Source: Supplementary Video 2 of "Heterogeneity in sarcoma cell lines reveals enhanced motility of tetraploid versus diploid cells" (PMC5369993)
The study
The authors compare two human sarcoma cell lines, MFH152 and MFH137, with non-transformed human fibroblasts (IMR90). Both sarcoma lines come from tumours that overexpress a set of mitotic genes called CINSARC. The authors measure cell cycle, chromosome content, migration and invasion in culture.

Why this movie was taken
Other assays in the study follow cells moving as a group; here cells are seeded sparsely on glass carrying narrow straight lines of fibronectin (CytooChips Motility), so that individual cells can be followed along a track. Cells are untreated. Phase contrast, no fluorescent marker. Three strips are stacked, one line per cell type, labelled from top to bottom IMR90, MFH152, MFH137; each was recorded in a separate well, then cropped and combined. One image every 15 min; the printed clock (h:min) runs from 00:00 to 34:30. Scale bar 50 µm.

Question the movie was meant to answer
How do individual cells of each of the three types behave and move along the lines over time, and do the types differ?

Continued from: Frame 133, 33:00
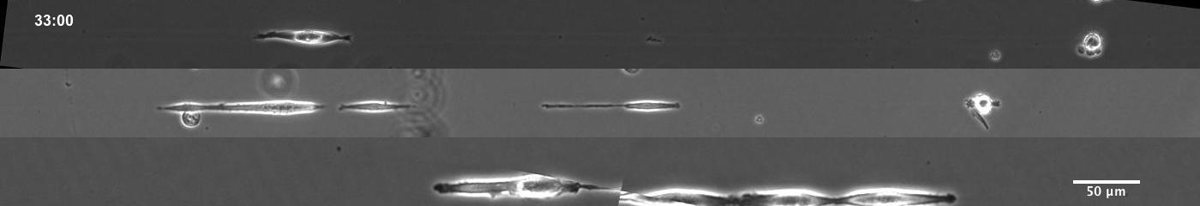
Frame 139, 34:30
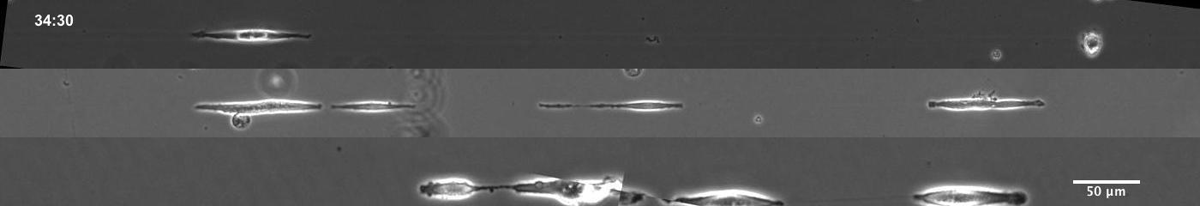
In MFH137, the head-on meeting ends in withdrawal. The carrier stays in contact through 33:15, then lets go of the facing pair and recoils about 55 µm in 15 min, back against its own neighbours; it is spherical by 34:00, then irregular. Collapse of the contacting front fits contact inhibition of locomotion, which in neural crest cells on lines separates most colliding cells within about 30 min [PMC3773336], but mitosis or chance adhesion loss could also explain it. The pair's near cell is not stopped: it crawls on into the vacated track, about 50 µm by 34:15. Its partner pulls the other way at about 36 µm/h behind a rebuilt foot, and their link thins and snaps between 34:00 and 34:15. The two bodies behind the carrier draw apart, still joined by a thin beaded strand, as in late separation of daughters.

The leading MFH152 cell re-adheres on both sides, flattens by 33:45 and stretches almost symmetrically to about 87 µm. That resembles respreading after mitosis, but only one spread body is resolved, so temporary rounding, failed cytokinesis or a lost sister remain possible.

The left IMR90 fibroblast performs a full stretch-and-release step: its front advances about 48 µm while its rear grips, then the rear drops about 58 µm by 34:15. Normal fibroblasts thus share this machinery. The other stays round, undivided.

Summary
Cells on fibronectin lines move by protruding at one end, gripping, and releasing the other, so net travel requires one dominant front. MFH137 first shortened as a linked pair (to 01:45), reversed by 03:30, then crawled persistently by repeated stretch-and-release, at up to about 60 µm/h (08:00–10:30) and later about 40 µm/h. Its leader rounded by 20:15 and probably divided by 20:45; a daughter respread and resumed its direction, then probably turned back at the field edge with its sister (26:15–27:00). The follower rounded by 23:00, was carried along by a third cell, and probably became two bodies by about 30:00. After a head-on contact at 33:00, the carrier recoiled and rounded, while the facing pair split in opposite directions by 34:15.

The leading MFH152 cell moved outward at about 20 µm/h until roughly 16:45, then repeatedly reversed, rounded at 30:45 and respread. A middle cell sat still for about 16 h, then slowly moved its body about 60 µm from an anchored tail.

The left IMR90 fibroblast moved its nuclear region about 155 µm in the first 10 h, with its tail anchored until 09:00, then stretched both ways to about 285 µm, recoiled at 18:00 and 27:00, and travelled the opposite way after 31:30. The other kept reversing, then rounded without dividing.

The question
Partly answered. MFH137 cells crawled fastest and most persistently: between 08:00 and 16:45 one front advanced roughly 410 µm. MFH152 was mixed: its leading cell covered about 150 µm in that time and later reversed (23:30, 34:30), while a small cell in the middle stayed near its starting place. IMR90 fibroblasts were not immobile: one moved its nuclear region at about 16 µm/h early on, near the leading MFH152 cell's speed, but then stalled, recoiled and changed direction (18:00, 27:00). The types therefore differ here in speed, persistence and probably rear-adhesion behaviour, but share one mechanism. Few cells, one field per type, unequal contacts and cells leaving view prevent a general claim about sarcoma versus normal cells.

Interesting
1. MFH137 rears often regrow a foot backward before letting go, and release lengths vary from about 100 µm upward (09:15–16:45). Adhesion turnover, not length alone, may set release. The cycle is clear, the cause uncertain. Test with paxillin imaging, traction-force measurements and ROCK or FAK inhibition.

2. After the leader's rounding, which lasted under an hour, a daughter resumed the mother's direction for about 3 h before probably turning back (20:45–27:00), so any polarity memory would be short-lived. The follower stayed round about seven hours before two bodies appeared, against about 70 min from rounding to cleavage for one cell in the study's separate MFH137 recording. That could mean delayed mitosis or detachment. Confidence is low, with single examples and no chromosome marker. Test with H2B and membrane reporters, scoring division timing and daughter direction.

3. Contacts ended differently. An MFH137 cell pushed a rounded cell aside and kept crawling (25:15), and MFH152 neighbours touched repeatedly without strong repulsion (16:45–30:15), but two spread MFH137 fronts met and one recoiled about 55 µm within 30 min (33:00–33:30). The recoil fits contact inhibition of locomotion as scored on fibronectin lines in neural crest cells [PMC3773336], but it is one event and that cell then rounded. Test many controlled spread-cell collisions per type, including IMR90, with cadherin or Eph receptor perturbation.

